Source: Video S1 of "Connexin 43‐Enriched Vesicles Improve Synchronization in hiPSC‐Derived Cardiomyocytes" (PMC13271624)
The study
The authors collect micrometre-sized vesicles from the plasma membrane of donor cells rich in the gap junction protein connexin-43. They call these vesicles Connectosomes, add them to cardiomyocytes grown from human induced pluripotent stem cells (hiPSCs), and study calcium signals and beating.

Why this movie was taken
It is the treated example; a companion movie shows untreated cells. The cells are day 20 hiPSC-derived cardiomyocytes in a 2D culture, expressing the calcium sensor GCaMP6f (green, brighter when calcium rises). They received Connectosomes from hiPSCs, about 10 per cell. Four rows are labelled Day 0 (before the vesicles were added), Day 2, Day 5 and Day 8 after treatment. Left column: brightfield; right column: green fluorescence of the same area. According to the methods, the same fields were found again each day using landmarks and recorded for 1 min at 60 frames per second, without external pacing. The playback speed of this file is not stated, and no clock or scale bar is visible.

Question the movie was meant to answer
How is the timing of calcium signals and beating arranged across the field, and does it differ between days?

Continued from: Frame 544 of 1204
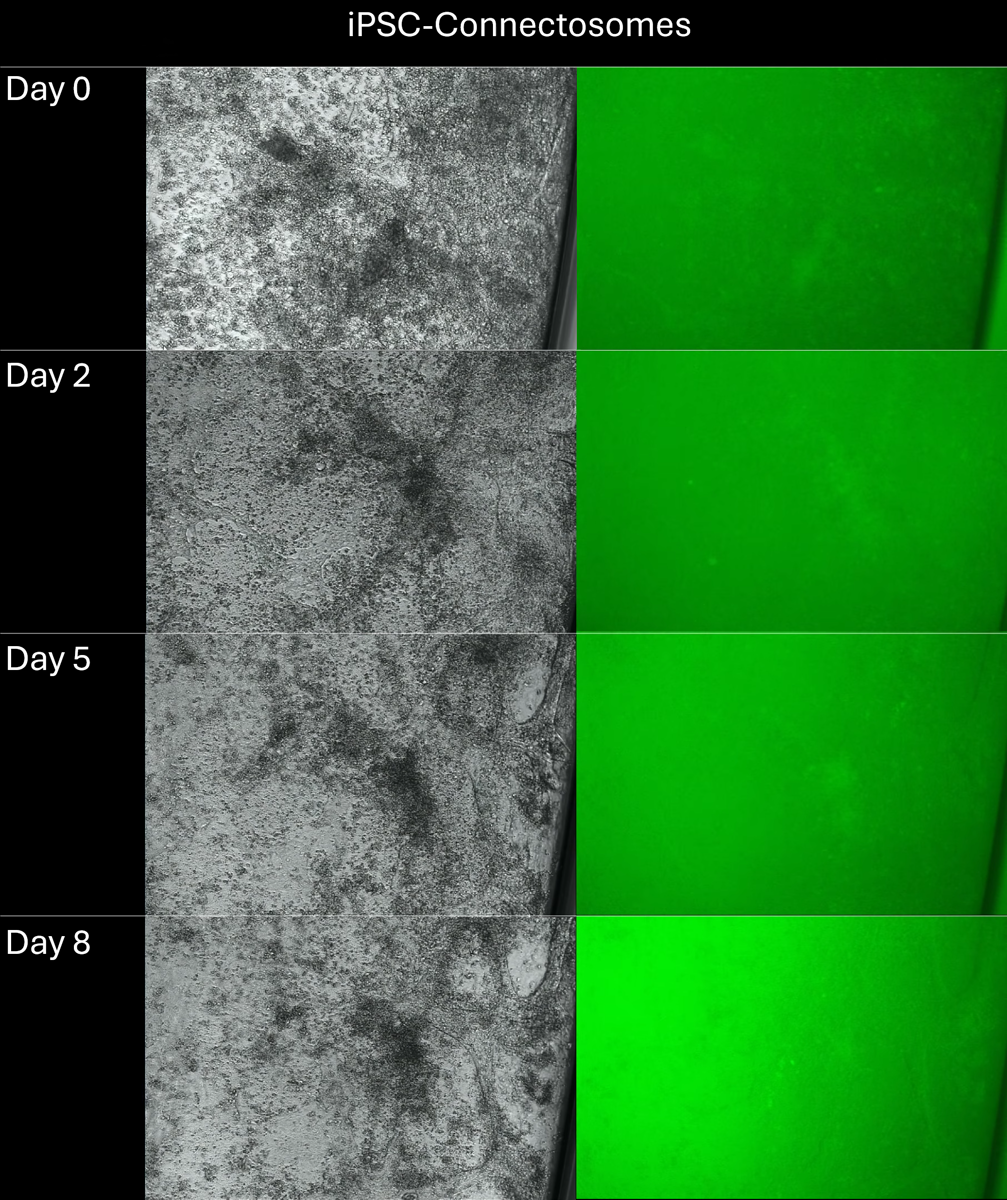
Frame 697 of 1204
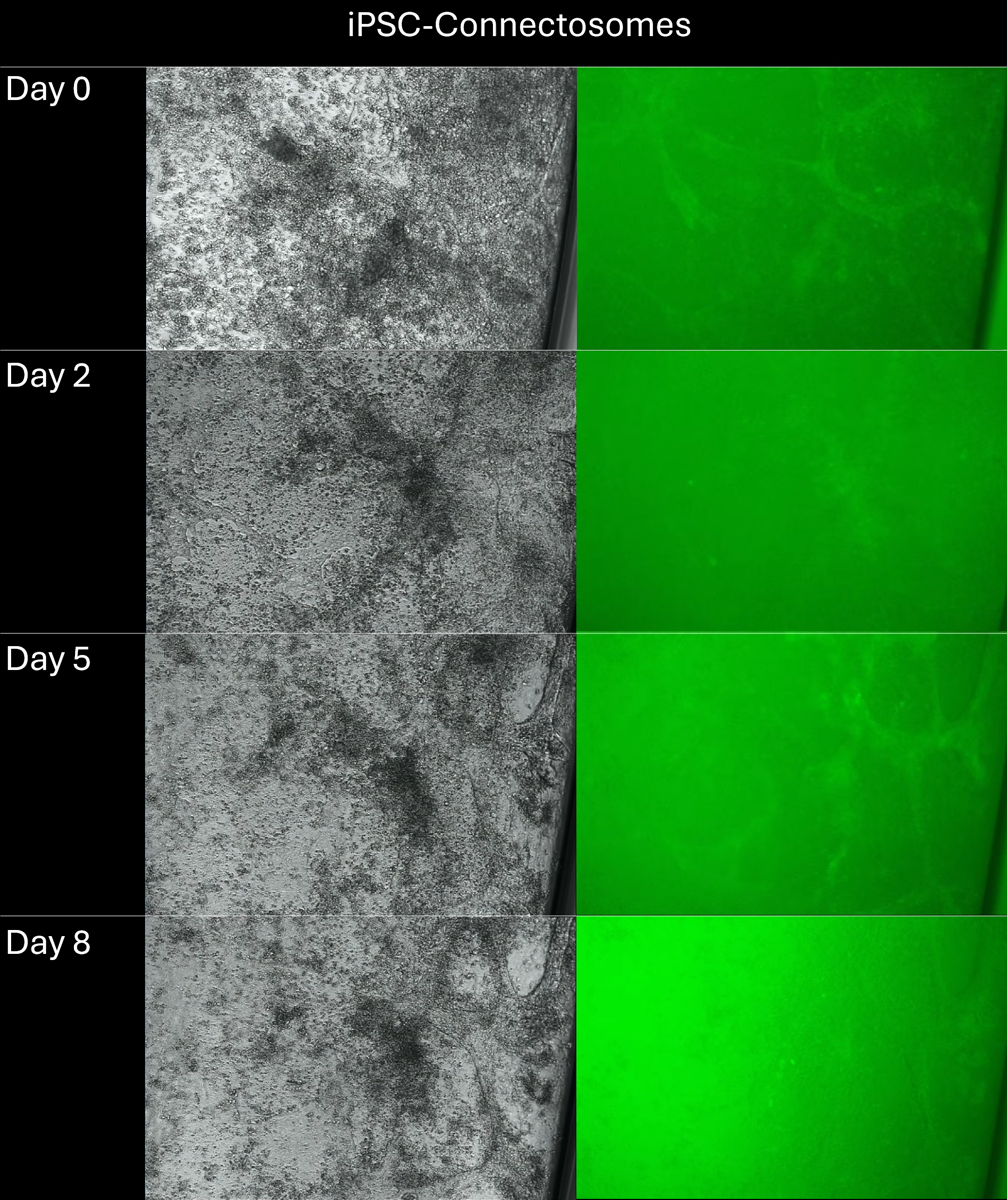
The Day 2 cardiomyocytes fire again after about 420 quiet frames. The inner arc and the patches farther in rise near frame 645, the clump and edge strands reach half height about one refresh later, and all return near rest by the current frame. Every region joins once, as in the previous Day 2 beat, so a shared impulse through gap junctions is likelier than coincidence. No region was seen to fire between the two beats, so pacing here is slow, not just poorly sampled.

At Day 0 the inner arc fires near frames 571, 619 and 673 and the network only near 577 and 679, so every second arc impulse still fails to capture it. The lone bright spot beside the dense clump switches on near frame 559 and stays bright through the following beats, again ignoring them.

Day 5 cells fire, recover and fire again, the inner arc leading and fading first each time. Day 8 strands fire once. The longer transient of the Day 0 network persists. The Day 5 brightfield clip restarts near frame 595, so contractions after that are replays; the calcium pane does not repeat.

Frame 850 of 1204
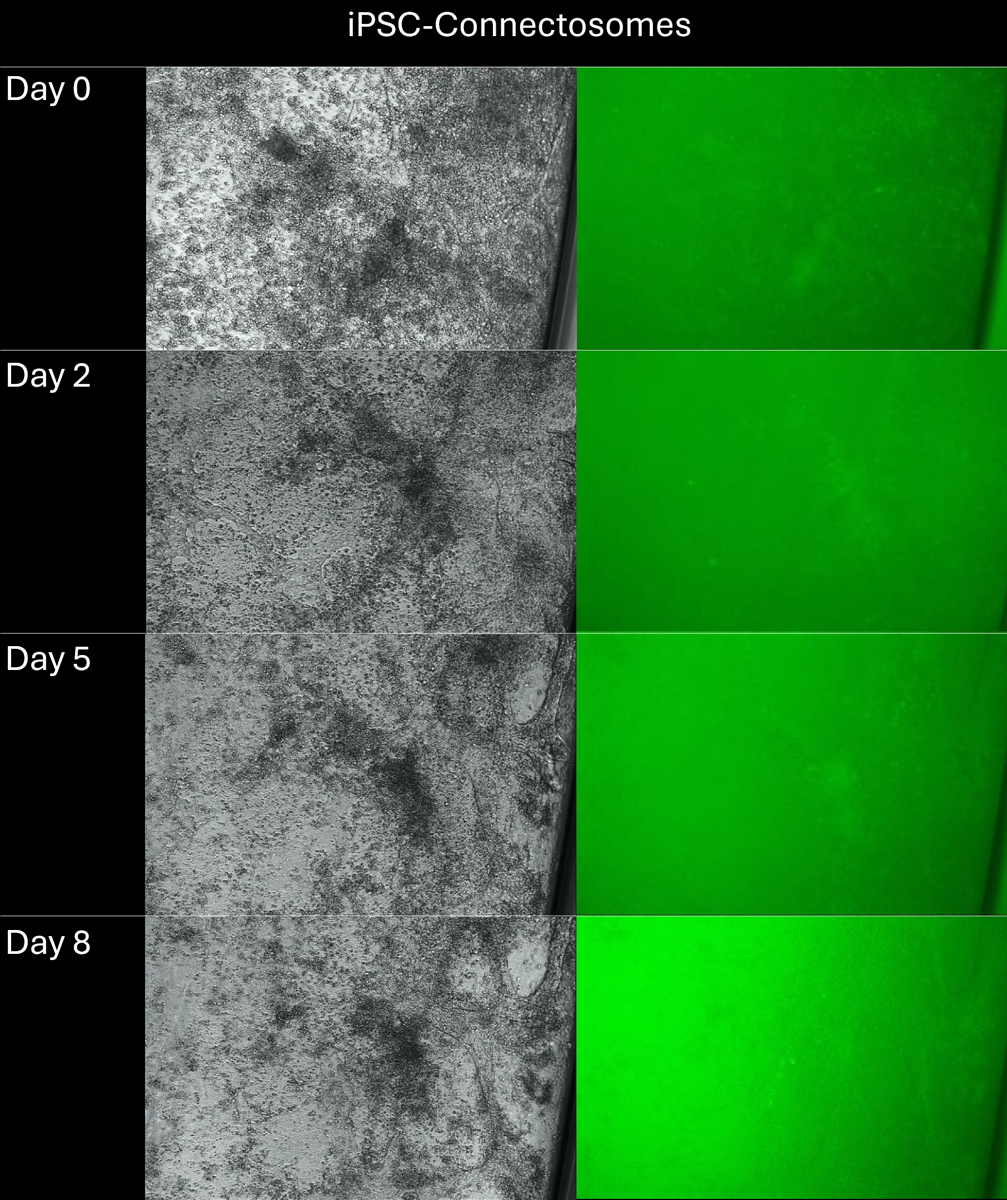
The cardiomyocytes at Day 5 fire once as a single unit, whereas those at Day 0 still split. At Day 0 the network fires near frame 775, following the inner arc's impulse near 769 by about six frames, and the arc fires alone near 721 and 817 while the network is decaying. Nearly all the signal is gone at both ages by the current frame. The network cycle is about 98 frames at Day 0 and about 111 at Day 5, so main pacing is similar if rows play at equal speed. At Day 5 the inner arc again rises and clears first.

Day 8 cells fire one transient, no larger than before, after a longer rest: about 162 frames against roughly 120 earlier. Inner and edge strands join it nearly together, so the pacemaker slowed while the field stayed coupled.

Day 2 shows no calcium transient, but its brightfield twitches once near frame 742. The lone bright spot at Day 0 falls back to rest near frame 790. The steadier glow over the dense clumps outlasts all beats and probably reflects thicker tissue. The Day 8 brightfield clip restarts near frame 826.

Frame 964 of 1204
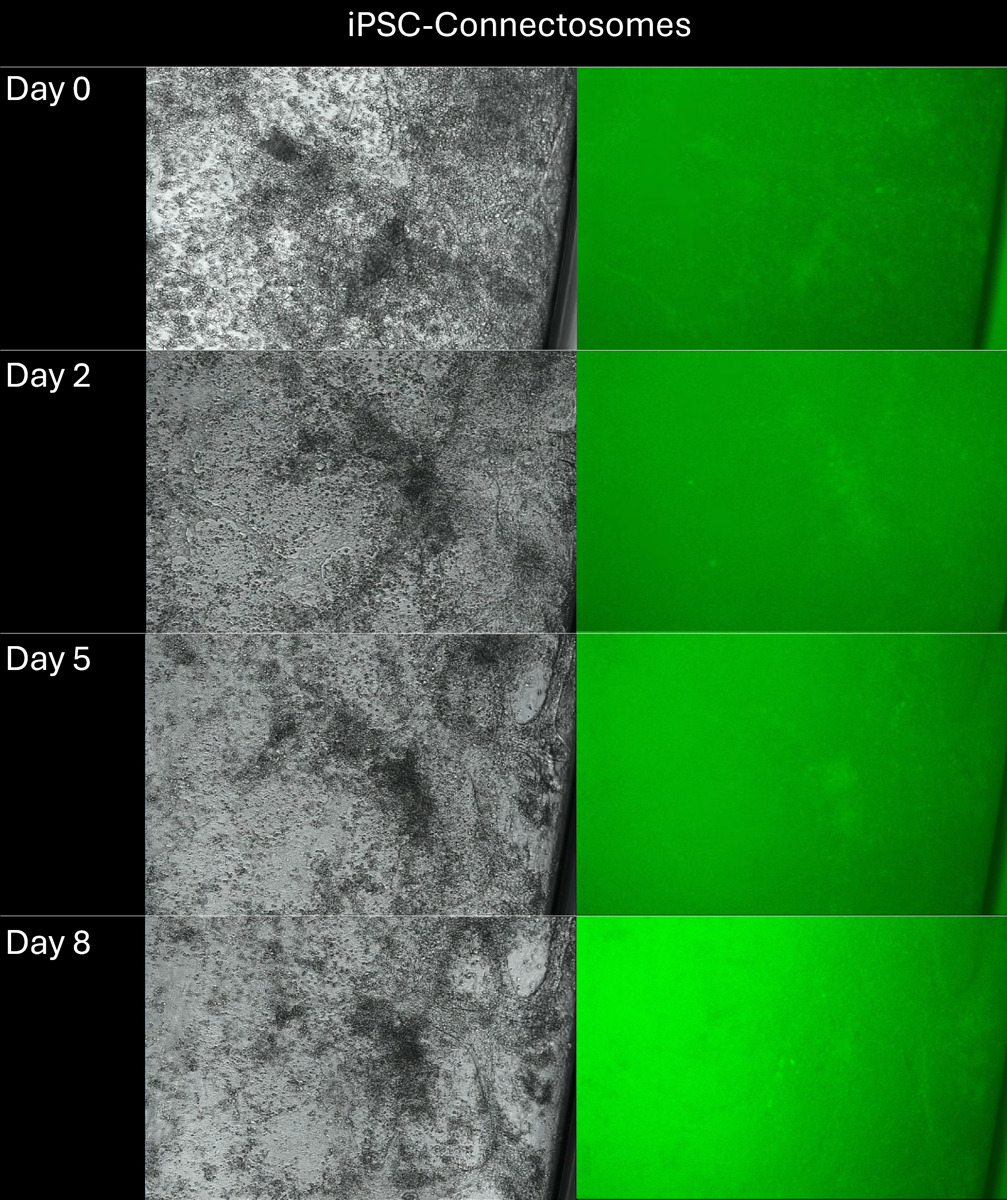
The Day 5 cardiomyocytes fire one beat in the usual inner-first sequence. GCaMP6f rises in the inner arc near frame 889, about six frames before the network near the well edge, and the arc fades first. An earlier rise as well as an earlier fall suggests that the impulse reaches the inner region first and travels toward the edge. A steeper calcium rise in the arc could contribute, but slower clearance near the edge cannot alone explain the order. The lead has recurred in nearly every beat, so it is a stable feature of the tissue.

At Day 0 the network flares near frame 877, again after an arc impulse at about 865. The arc fires alone near 919 and is rising once more at the end, with the network still at rest. Two arc beats for each network beat therefore continue.

Day 8 inner and edge strands light within a few frames of each other, then fade, while Day 2 shows no calcium transient. Brightfield contractions continue at Days 0, 5 and 8; those at Days 5 and 8 repeat earlier footage.

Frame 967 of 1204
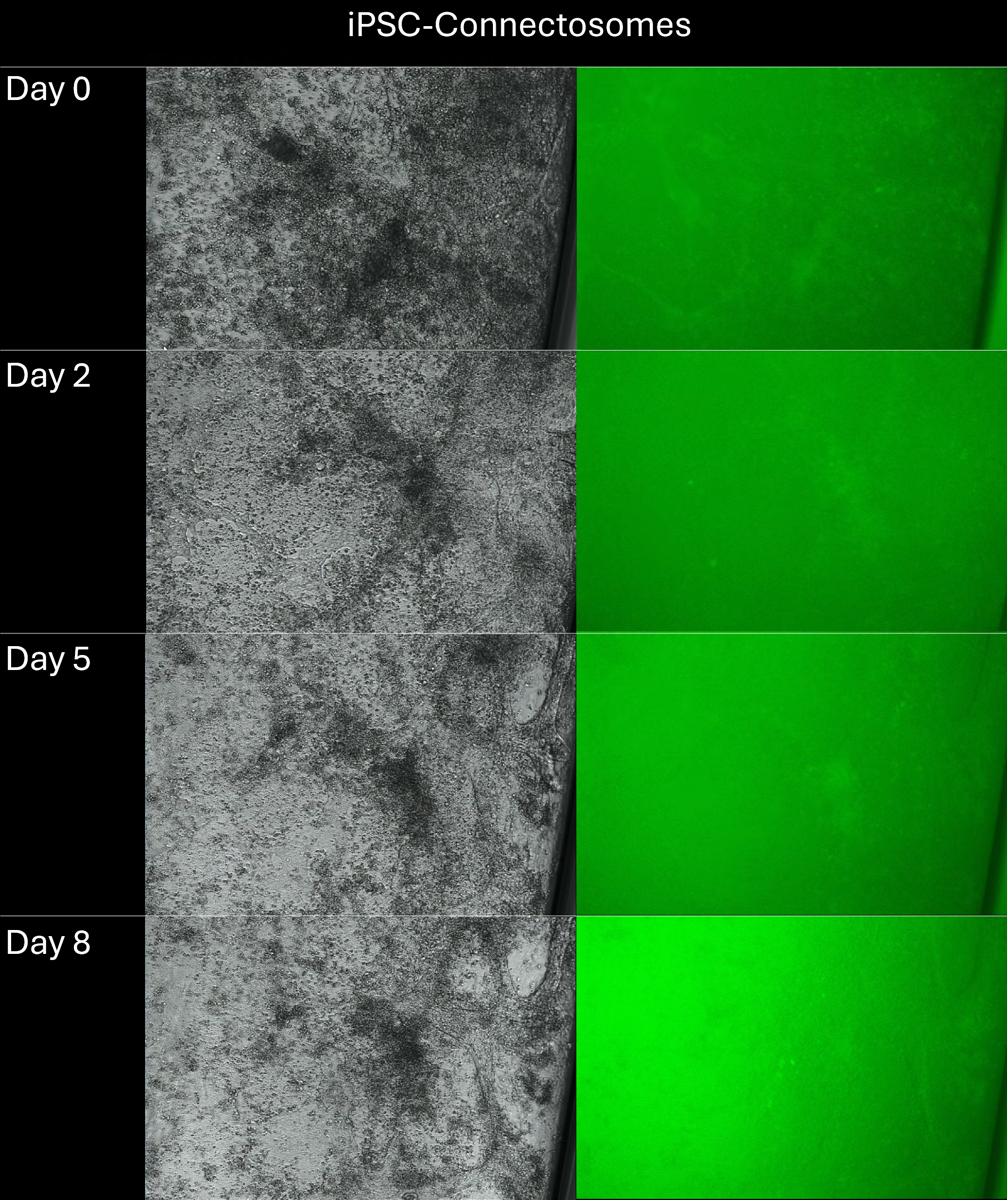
The Day 0 cardiomyocytes are starting another beat, and its order is visible. The inner arc, already at about 40% of its peak at the previous frame, climbs to about 80%; the curved strand farther from the well edge rises from rest to more than half its peak; and the network toward the edge is still near rest. The rise fits calcium entry through L-type channels triggering sarcoplasmic release. The sequence suggests an impulse leaving the fast inner arc, passing to the curved strand and then toward the edge through gap junctions. A common source outside the field that reaches these strands at different times would look the same.

Day 2 and Day 5 cells stay at rest, and Day 8 shows no new beat.

The Day 0 layer returns abruptly to its dimmer brightfield view because that clip restarts from its beginning here. Contractions after this point are replays and add no independent evidence, but the calcium recording runs on without repeating, so its beats still count separately.

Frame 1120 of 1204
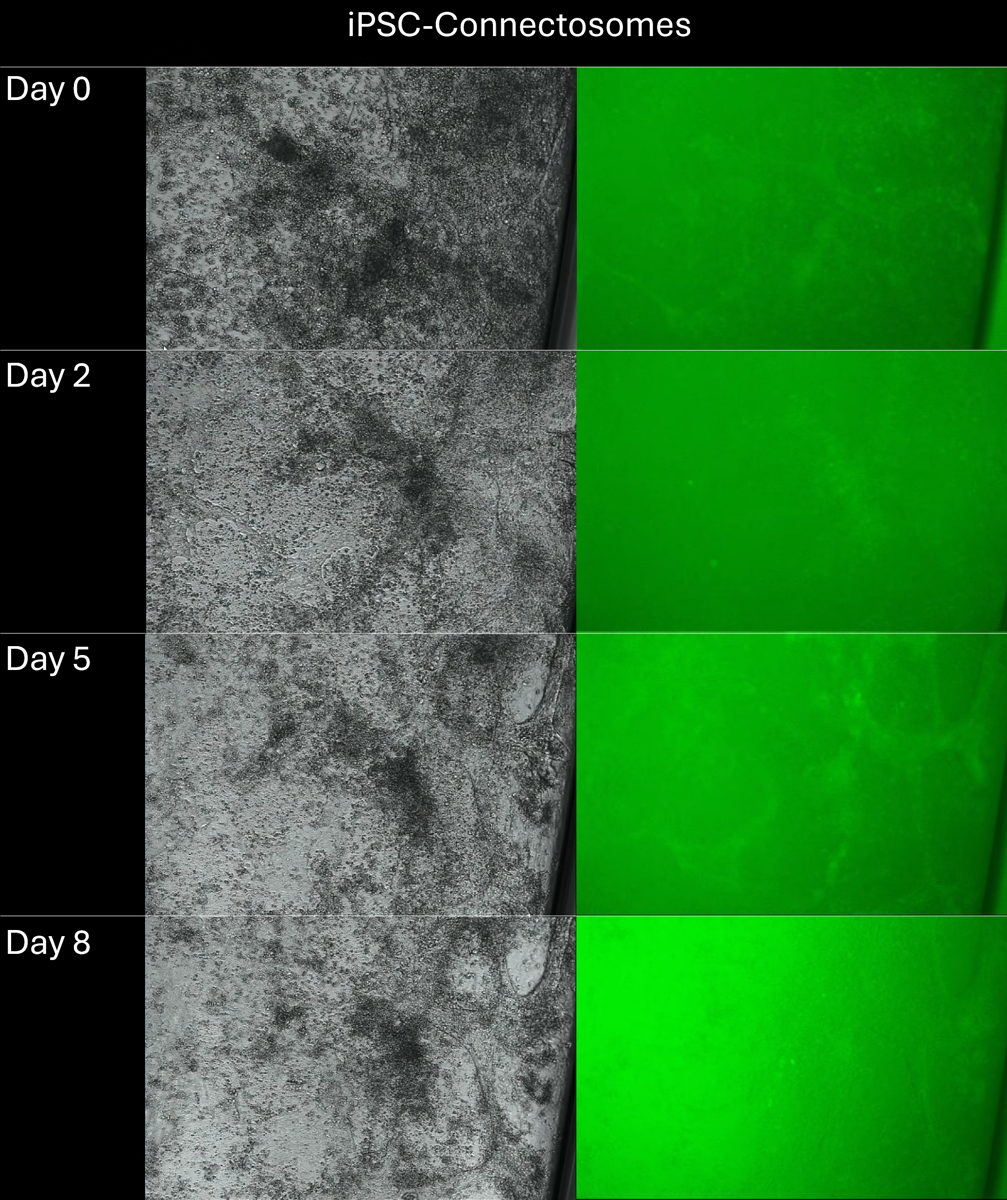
The Day 0 tissue shows its two rates again. The network toward the well edge fires near frames 973 and 1069, while the inner arc fires near 967, 1015, 1063 and 1111. The network follows about six frames after the arc's first and third impulses. The second finds the network decaying and does not re-excite it, and the arc is in its fourth at the current frame while the network loops fade. Impulses that arrive before the network recovers, or a junction that passes too little current, would both produce this; in other hiPSC cardiomyocyte sheets, a narrow-to-wide path failed in this 2:1 way under fast pacing (PMC6610482).

Day 5 strands flare near frame 1003, rest and fire again near 1111 to 1117, with the inner arc and edge network matched one to one and the arc leading. Day 8 cells fire once, with a calcium rise as large as any in the movie so far. Day 2 shows no calcium transient.

An inner lead exists before treatment, so the layout of the tissue probably sets where impulses start. What differs by day is whether the edge network follows every one.

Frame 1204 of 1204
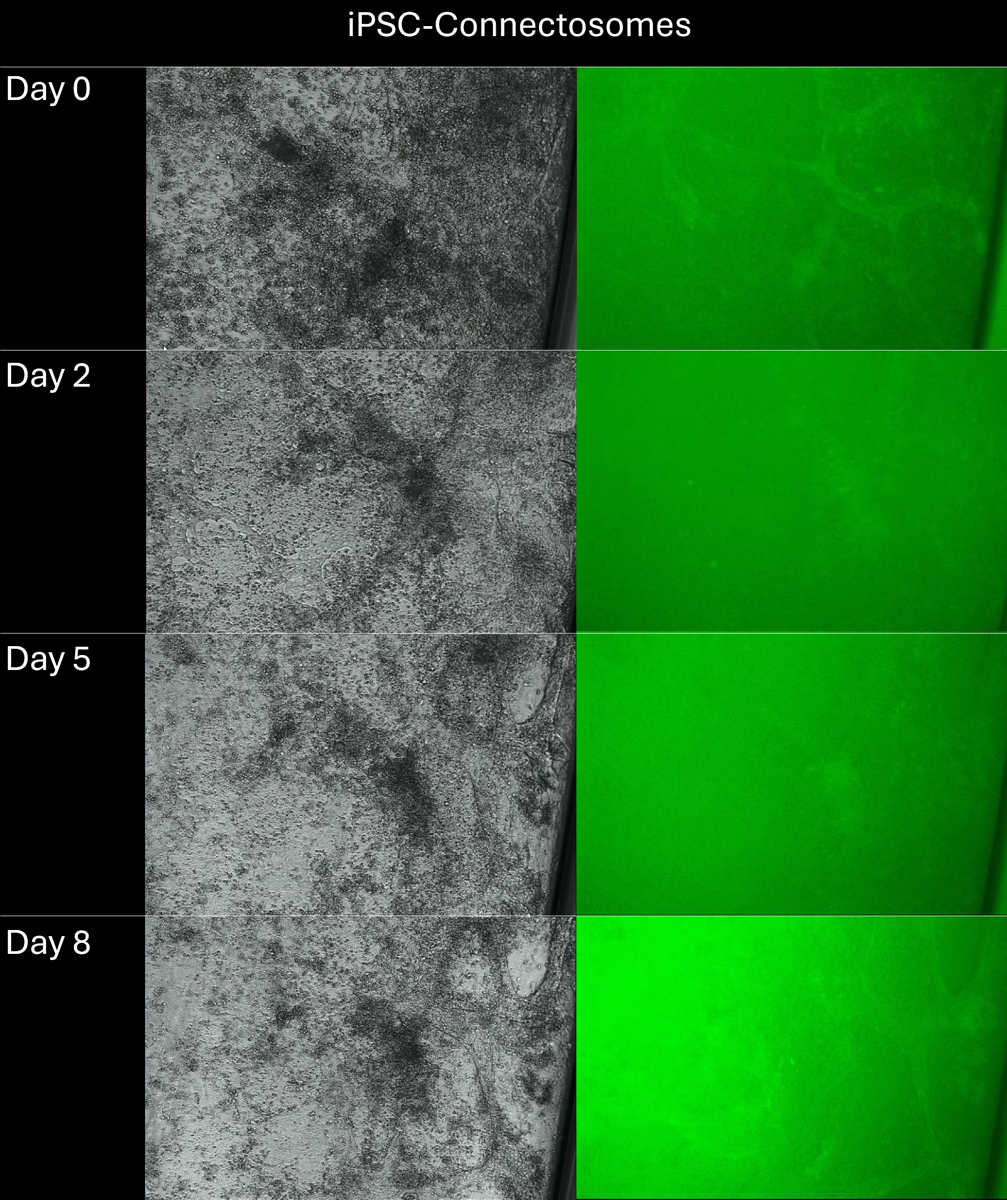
The Day 5 cardiomyocytes complete a transient in the familiar order, inner arc fading before the edge network, and rest to the end. At Day 0 the inner arc fires near frame 1162 and the network follows near 1171; at the last frame the network is still lit while the arc has already relaxed and can fire again. Day 8 cells begin a last beat near 1186, inner and edge strands almost together. Day 2 shows no calcium transient, though its brightfield twitches once near 1147.

Across the movie, the Day 0 inner arc fires 24 times while the network fires 12, always with the network a few frames behind every second arc impulse. At Days 2, 5 and 8 every sampled strand, including what appears to be the same arc, joins each beat once. The field therefore passes from 2:1 to 1:1 timing between Day 0 and Day 2, a result that does not depend on playback speed.

Better gap junction coupling is one explanation. Slower pacing, which gives the network time to recover, or simple ageing of the culture could do the same, so a Connectosome effect is plausible but not shown by this field alone.

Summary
These hiPSC-cardiomyocytes pace themselves, and calcium entry plus sarcoplasmic release presumably brightens GCaMP6f with each beat. On Day 0 the field keeps two rates: the branching network toward the well edge fires every 98 frames or so (12 times), while an arc-shaped strand farther in fires about every 49 (24 times). The network follows every second arc impulse by 6 to 12 frames.

From Day 2 on, every sampled strand, including what appears to be the same arc, joins each beat once. Day 2 fires only twice, near frames 235 and 650. Day 5 fires about every 111 frames, with the arc usually leading the edge network by 3 to 9 frames. Day 8 fires about every 120 frames, then every 135 to 162 after frame 595, with inner strands leading by 3 to 6. Calcium images refresh about every six frames, so small differences in lag are not resolved.

Contraction appears in brightfield on every day as small displacements. It is confined to the inner region in alternate Day 0 beats, and broad at Days 5 and 8. Its phase does not match the calcium pane, and the Day 0, 5 and 8 brightfield clips restart near frames 965, 595 and 826, so the panes were not recorded together.

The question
Timing does differ between days. Before treatment the field is locked 2:1, with both calcium and contraction faster in the inner region; at Days 2, 5 and 8 it is locked 1:1 with a short inner-first lag. This ratio holds whatever the playback speed, whereas comparing rates between rows assumes equal speed.

The cause is less certain. In the untreated companion movie, regions keep different or irregular rates at Days 0, 2 and 5, and at Day 8 the sampled strands share one rate, but one strand leads the others by about 45 frames, a fifth of the cycle, against roughly 3 to 5% here at Days 5 and 8. That supports earlier and tighter locking with Connectosomes, but it is one field each, with different tissue layouts. Calcium-to-contraction delay is not answered.

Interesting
1. The fixed 2:1 ratio at Day 0 suggests impulses leaving the arc are blocked every other time, as in other hiPSC-cardiomyocyte sheets with a narrow path into wider tissue under fast pacing (PMC6610482). High confidence in the ratio, moderate in block. Test: voltage mapping at full frame rate while pacing the arc at several rates, before and after a gap junction blocker.

2. Locking appears by Day 2, when beats are also rarest. Added connexin channels could carry each impulse, or slow pacing could simply let the network recover. Low to moderate confidence in the first. Test: pace Day 2 and Day 5 cells at the Day 0 arc rate, with vehicle and connexin-deficient vesicles; retained 1:1 firing would favour coupling.

3. The Day 5 edge network loops around a dense patch that does not fire and past one clearing; by Day 8 the patch has become a second clearing, still bordered by active strands. Cells there may have died or been pulled away, reshaping conduction paths. Confident about the change, unsure of cause. Test: time-lapse with viability, troponin and connexin-43 staining, with and without a myosin inhibitor.

